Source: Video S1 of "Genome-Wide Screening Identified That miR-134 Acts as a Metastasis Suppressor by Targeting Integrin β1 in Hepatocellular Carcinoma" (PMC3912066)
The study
The authors transfect SK-HEP-1 cells, a human line used as a model of hepatocellular carcinoma, with 646 human microRNA mimics one at a time and test whether each changes cell migration, using a wound-healing assay filmed by time-lapse microscopy.

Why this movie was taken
It is the reference condition, cells given a negative control instead of a microRNA mimic; companion videos show cells given individual microRNAs. Cells were transfected for 48 hours, then plated in wells with plastic inserts. After 24 hours the inserts were removed, leaving a cell-free gap (the "wound"), and the cells were washed once. It is a single greyscale view with no fluorescent marker described, taken with a 10× objective at 37°C and 5% CO2. Methods give one image every 30 min for 24 hours; no clock or scale bar is visible in the frames supplied. The file has 138 frames, about 55 of them distinct, so some repeat.

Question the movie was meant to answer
How do control cells at the edges of the gap behave over time, and does the width of the gap change?

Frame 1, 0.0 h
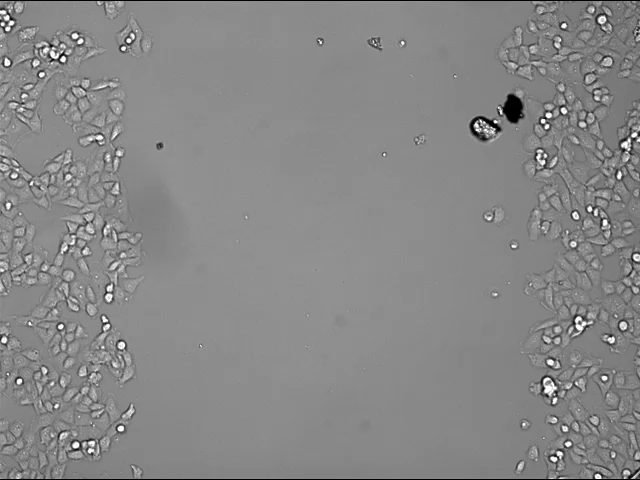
Two banks of SK-HEP-1 cells face each other across open substrate, ready to move but not yet committed to it. The line came from a human liver tumour, but other work describes it as mesenchymal or endothelial-like, so its cells should hold on to one another only loosely. Such cells crawl by pushing out actin-rich lamellipodia, gripping the matrix through integrin adhesions and pulling up the rear with myosin. A neighbour's contact normally suppresses protrusion, so a free edge biases movement outward. Because the insert was lifted rather than the layer scratched, the main cue should be open space, with little wounding. The experiment asks how far control cells advance, setting the baseline for each microRNA mimic; division could also add cells.

At this moment the gap takes up well over half the field and is almost empty, apart from a few isolated cells and debris. Both banks have fairly straight margins left by the insert, and the cells behind them are polygonal or short spindles. Neither bank is fully confluent, so cells also have free space behind the front. Some edge cells already show thin, flat margins, but few are elongated into the gap. Bright, rounded cells on the layers could be dividing, dying or poorly attached; one frame cannot tell.

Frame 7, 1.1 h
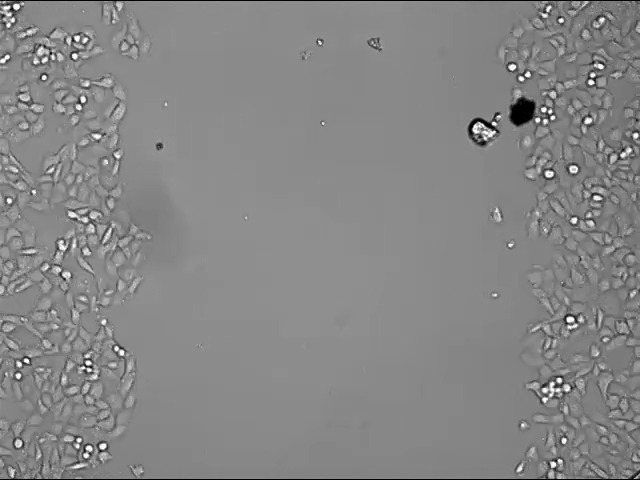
The banks are restless but not yet advancing. Over this first hour SK-HEP-1 cells change shape and shuffle among their neighbours, while the gap stays essentially as wide as before. This suggests the motility machinery is running but not yet steered outward: edge cells probably still need to polarize, stabilizing a front lamellipodium and adhesions before they can pull forward.

The clearest shift is in the lower part of the left bank, where cells fill a notch in the margin and several lie elongated along the edge instead of pointing into the gap. A little above, a few cells extend short tips outward. The isolated cell or small group ahead of the right bank becomes narrower but hardly travels. Slightly softer focus could hide thin lamellipodia.

Bright round cells now sit at new places, including a close pair near the right margin. Mitotic rounding could explain some, but loosely attached cells drifting in would look the same.

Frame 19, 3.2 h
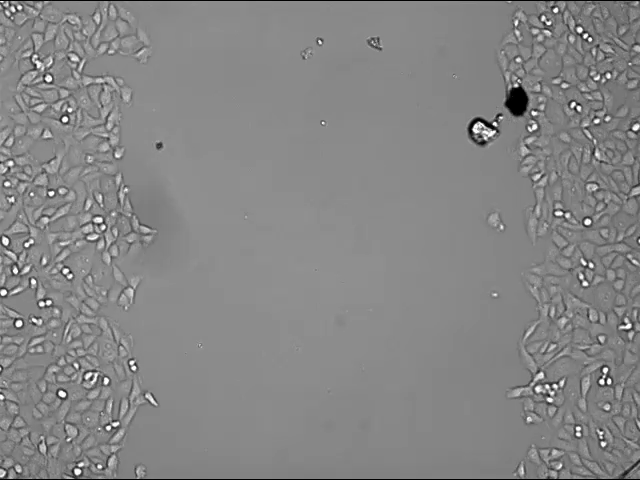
The banks are closing ranks and sending out their first scouts, but the front as a whole has hardly advanced. SK-HEP-1 cells have spread into much of the bare substrate within both banks, especially the left, so the layers look more continuous. Open space behind the front probably absorbs much of the early movement, because cells there also have free edges.

At the margins, a few cells now polarize outward: slender cells point into the gap from the lower part of each bank, and a projecting group midway down the left bank reaches slightly farther. The isolated cell ahead of the right bank still barely travels. Beside it, a dark particle touching that bank turns and shifts along the margin while its neighbour stays put; an adjoining cell stretches to meet it, so cells are probably tugging it by myosin-driven traction.

Bright round cells keep appearing and disappearing at different sites, often in close pairs, which makes mitosis more likely for some, though no division can be followed from start to finish.

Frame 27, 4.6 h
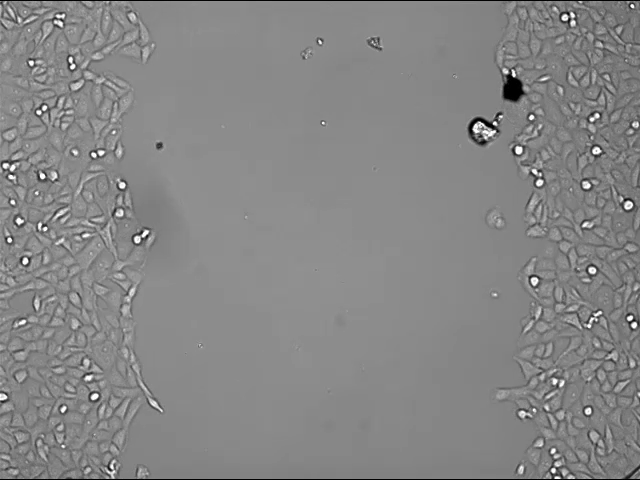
The SK-HEP-1 cells at the margins are now pushing outward in places, but the gap as a whole has barely narrowed. In the lower left bank, slender cells line up end to end into an oblique strand whose tip edges outward, and elongated cells bridge the indentation above it. On the right, the lower scout lengthens toward open space, and a broad, thin lamella spreads beneath the dark particle as that particle moves farther along the margin. Probably Rac- and Arp2/3-driven actin growth extends these fronts, while weak coordination between neighbours keeps the advance patchy.

Division can briefly interrupt a leader's crawling. The spread cell at the tip of the left bank's projecting group rounds up, then two bright bodies appear in its place. This is the strongest evidence of mitosis so far, although chromosomes are not visible. The isolated cell ahead of the right bank changes shape without travelling, so protrusion alone is not producing net migration there.

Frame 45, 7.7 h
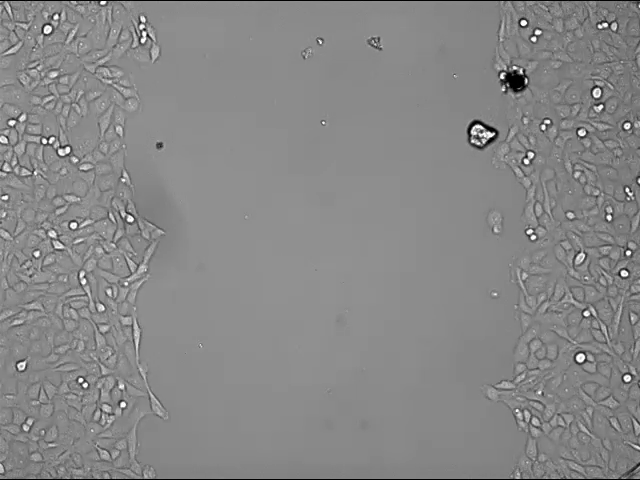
The SK-HEP-1 fronts are advancing locally, and division now looks like a pause in crawling, not an end to it. At the tip of the left bank's projecting group, the bright pair gives way to flattened cells that form a sharp point farther into the gap. This supports the mitosis reading: daughters probably rebuild their adhesions and protrude again. The left strand repeats the sequence: a cell at its tip rounds up by 5.6 h, is a pair by 6.3 h and has respread by 7.4 h, while the tip barely advances. On the right margin, below the particles, one round cell becomes a close pair, probably through cytokinesis.

Proliferation therefore adds cells at the edge, but the clearest outward gains come from crawling and spreading. Right-bank cells push out toward the bright particle, and the lower scout gains a broader base as neighbours join it. Behind the left strand's tip, slender cells form an inward-curving margin, perhaps under actomyosin tension. The isolated cell still does not travel, and the gap has narrowed slightly and unevenly, by about 8% since the start.

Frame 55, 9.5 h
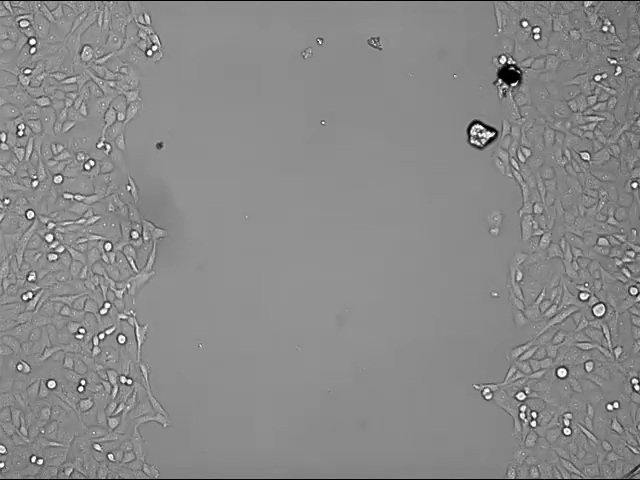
The right bank's lower scout now behaves like a leader: SK-HEP-1 cells behind it elongate and line up obliquely toward it as its pointed front reaches farther into the gap. The leader's pull, contact guidance between neighbours, or both probably orient this stream. By 9.5 h the flat, triangular cell at the tip has rounded into a two-lobed body with a cleft, most likely in cytokinesis, while a slender neighbour holds the point. Leading therefore does not stop a cell from dividing.

Division and crawling keep alternating elsewhere. The two bright pairs on the right margin below the particles stay round at first, then flatten into the layer within about an hour, as daughters rebuilding adhesions would. Cells there now lie along the concave edge, which hardly advances. The left bank's two points also gain little ground. The dark particle shifts again while a stretched cell lies against it, consistent with traction. Overall, the gap remains wide, with progress concentrated at the leader.

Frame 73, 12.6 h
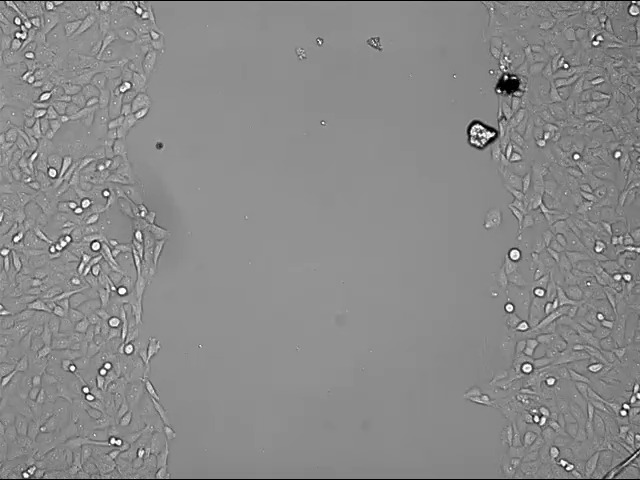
The lower right lead pauses while its own cells divide. The two-lobed SK-HEP-1 cell behind the tip largely flattens by 9.8 h. A second cell at the tip then rounds up by 10.5 h, is a pair by 10.9 h, and its daughters draw apart and respread by 12.6 h. The point gains little meanwhile, then regains a broad, triangular lamella, as expected if mitosis dismantles adhesions (in other cells, CDK1-cyclin B1 does this; PMC9106588) and daughters rebuild them. Followers still aim at the point, so the stream keeps its direction through the pause.

A different kind of leader appears just above it at about 10.5 h: a very flat cell whose granular body lies behind a wide, smooth, fan-shaped lamella, probably a sheet of branched actin. Its faint curved edge creeps outward.

Behind the concave edge, two cells round up, form pairs about half an hour later and largely flatten within another hour. By 12.6 h a teardrop-shaped edge cell has given way to a large round one, and others along that edge are rounding. On the left, the slender strand breaks up as cells round or shorten, and a new protrusion forms midway along it; the projecting group gains little. The dark particle moves toward the bright one, consistent with traction. The isolated cell stays put, and the gap is about 13% narrower than at the start.

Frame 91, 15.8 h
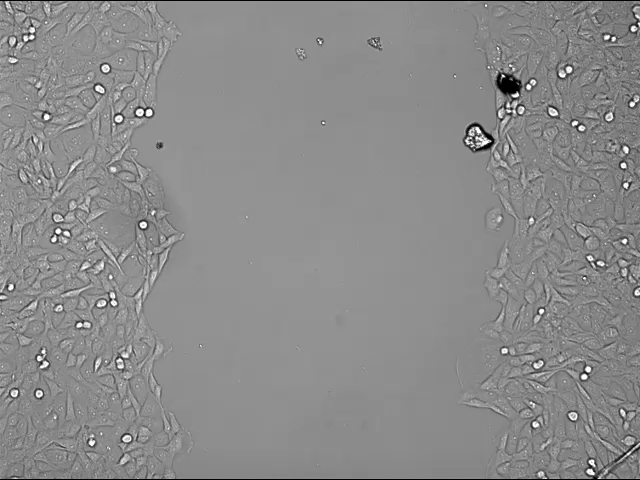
Division and crawling together fill the concave right margin that had lagged. The large round SK-HEP-1 cell there splits into a bright pair within about half an hour, confirming the suspected mitosis. The pair lengthens and flattens by about 13.7 h. Beside it, broad triangular cells, one of them already present at 13.0 h, push out lamellae, so neighbours as well as respreading daughters probably carry the edge outward through new integrin adhesions and actin growth. Another pair beside the bright particle also rounds and respreads.

Crawling drives progress elsewhere. The left bank's projecting group sharpens and reaches farther out, while cells spread into the indentation above it and the lower left margin edges forward. The lower right leader gains little at its tip, but the flat, fan-shaped cell above it keeps gliding outward, and its thin curved edge has drawn level with that tip by 15.8 h. The isolated cell stays put as the right bank catches up with it. The advance is therefore more evenly shared along both fronts, though about four fifths of the gap remains.

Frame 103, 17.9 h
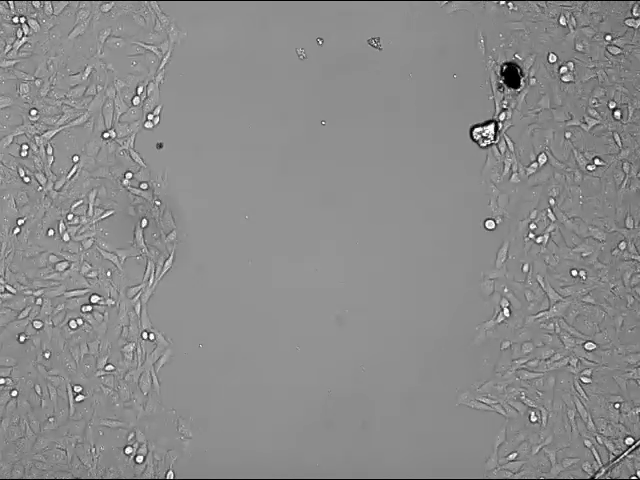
The isolated SK-HEP-1 cell ahead of the right bank, which has changed shape for hours without travelling, now lets go of most of its spread contact. It stays flat until about 17.2 h, then becomes a bright sphere in the same place by 17.9 h. Entry into mitosis is likely, with adhesions dismantled and cortical tension rising, but detachment or death would look the same until it divides or respreads.

Division continues behind the front: two right-bank cells round up by 16.8 h, form pairs by 17.2 h and begin to respread by 17.9 h, adding cells without directly moving the edge.

Edge cells also move their surroundings. The bright particle turns and is drawn toward the right bank while the dark one rotates and shifts along the margin, consistent with traction from attached cells. On the left, the projecting group's point blunts slightly as elongated cells lie along its edge, while cells above it gain a little ground. The lower right leader's old tip holds its position as the fan-shaped cell's edge moves past it. The thinnest margins are hard to follow here, but the gap is still shrinking slowly, to about four fifths of its starting width.

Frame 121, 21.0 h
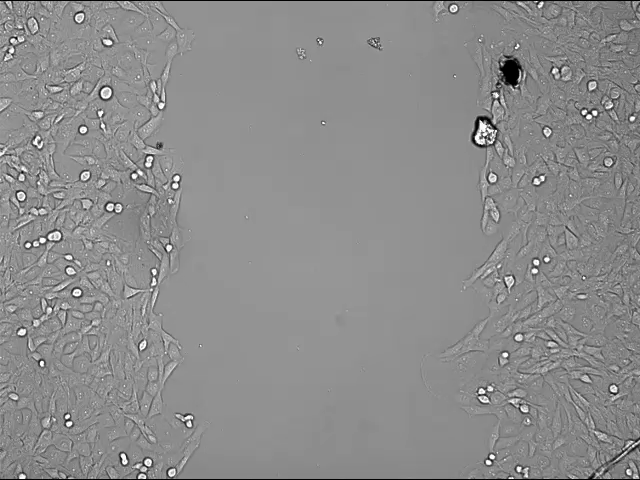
The isolated SK-HEP-1 cell ahead of the right bank was in mitosis, not dying: its sphere becomes a pair by 18.4 h, and the daughters flatten by 19.4 h. They stay side by side, now joined to the margin by slender cells stretching down from the bright particle, so the bank gains ground partly by incorporating them.

A little lower, a spread edge cell rounds up by 18.9 h and is a pair by 19.4 h. A large triangular neighbour was already stretching outward beside it. By 21.0 h that neighbour and probably at least one respread daughter form a pointed bundle reaching obliquely into the gap.

Leadership has changed in the lower right stream. The fan-shaped cell now leads, its thin curved edge still gliding outward, and the pointed bundle on its upper flank passes the old tip mainly after 20.0 h. The old leader stalls, and just behind it a cell rounds up by 20.3 h and is a pair by 21.0 h, so division again accompanies a pause there. Followers already aligned behind probably make this handover easy.

On the left, the lower margin pushes out modestly while another edge cell rounds and divides. The gap has lost about a quarter of its width but remains wide.

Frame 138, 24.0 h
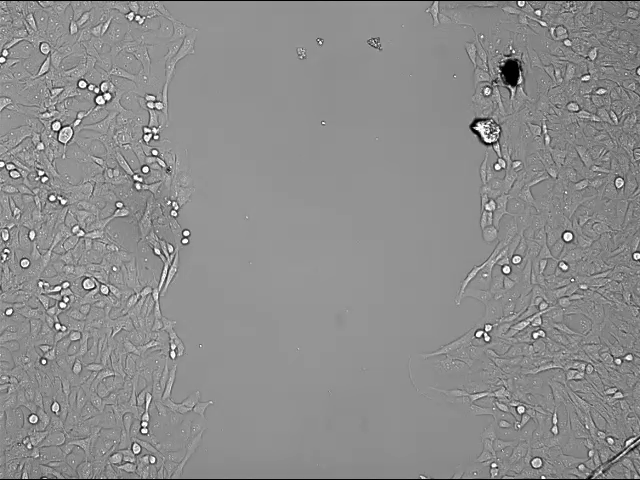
By 24 h, control SK-HEP-1 cells have closed just over a quarter of the gap, with local leaders farthest ahead. The fan-shaped cell still heads the lower right stream. Its thin edge has advanced steadily since about 12 h, roughly two to three times as fast as the average front, probably on sustained branched-actin growth. Long spindles line both its flanks: the pointed bundle above and, below, cells stretching out where the old leader's neighbour divided. On the left, the lower edge cell seen dividing earlier has respread by 22.1 h, and a pointed cell there reaches farther out.

Rounding rises most in the left bank, from about 40 to more than 60 bright, round cells after 21 h, many in pairs near its margin. A burst of division is likely, though some could be dying or loosely attached. On the right, several cells below the bright particle round or pair by 22.1 h; some have lengthened by 23.5 h, others have not. That stretch scarcely moves outward, so daughters add cells without guaranteeing advance.

A speck that lay still in the gap until left-bank cells reached it at about 21 h is then carried along that margin, and the bright particle turns on the right, both consistent with traction. Slender left-bank cells bridge an indentation, perhaps under tension. The last half hour is probably a repeated image, not arrest. The control baseline is slow, uneven closure: crawling extends the front, while proliferation interrupts and then replenishes it.

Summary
SK-HEP-1 cells at a free edge probably polarize by actin-driven protrusion, new adhesion and myosin contraction, with open space and neighbours biasing direction. At 0 h, two loose banks of mostly polygonal or short spindle cells face an almost empty gap. Over the first 3–4.6 h, cells fill the bare patches within the banks and a few scouts point outward; net narrowing starts at about 2 h and then stays slow and nearly steady. The lower right stream has followers aligned behind its pointed tip by 9.5 h. Two cells at that tip divide between about 9.5 and 12.6 h, and the tip stays nearly still from about 13 to 20 h. A very flat, fan-shaped cell appears beside it at about 10.5 h, glides outward, draws level by about 16 h and leads to the end. Division runs throughout: edge cells round up, form pairs and usually flatten within one or two hours, so mitosis interrupts crawling and then supplies new edge cells; rounded cells rise in the left bank after 21 h. Cells also shift particles along both margins, consistent with traction. By 24 h both fronts have advanced unevenly, furthest at the lower right, and the gap remains open.

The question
Yes, the gap narrows, but it does not close. Its average width falls by about 4% at 4.6 h, 9% at 9.5 h, about 20% at 17.9 h and 28% at the end, when it still spans a little over two fifths of the field. Both banks contribute similarly. Edge cells extend, retract, round up, divide and respread, and advance mainly through local leaders instead of a uniform sheet. The movie answers this clearly for the direction of change and edge behaviour, but only partly for rate: there is no scale bar, frames repeat and only one well is shown. It cannot separate crawling from proliferation quantitatively, or show any microRNA effect by itself.

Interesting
First, the isolated cell or small group ahead of the right bank changes shape for about 17 h without travelling, then a cell there divides. Open space alone may not drive persistent migration; contact with neighbours may supply direction. The observation is firm, but the cause is uncertain with one example. Track sparse cells and edge cells, and perturb cell contacts.

Second, the fastest leader is not the pointed cell that first led. The fan-shaped cell's edge advances roughly two to three times as fast as the average front, and no division of it is seen, while cells at the pointed tip divide repeatedly and that tip stalls. The sequence is clear; whether division causes the loss of lead is a guess, since the tip also stays still for hours after the daughters respread. Label nuclei and actin, track lineages and block division while measuring closure.

Third, cells in the lower right stream change from short, mixed orientations at 0 h to long, aligned spindles, even behind the front. Local alignment there roughly doubles, but the left bank as a whole shows no lasting rise, so this belongs to the stream and not to the whole culture. It could reflect pulling by the leaders, contact guidance or local density. Map traction and compare streams with quiet stretches of the same edge.

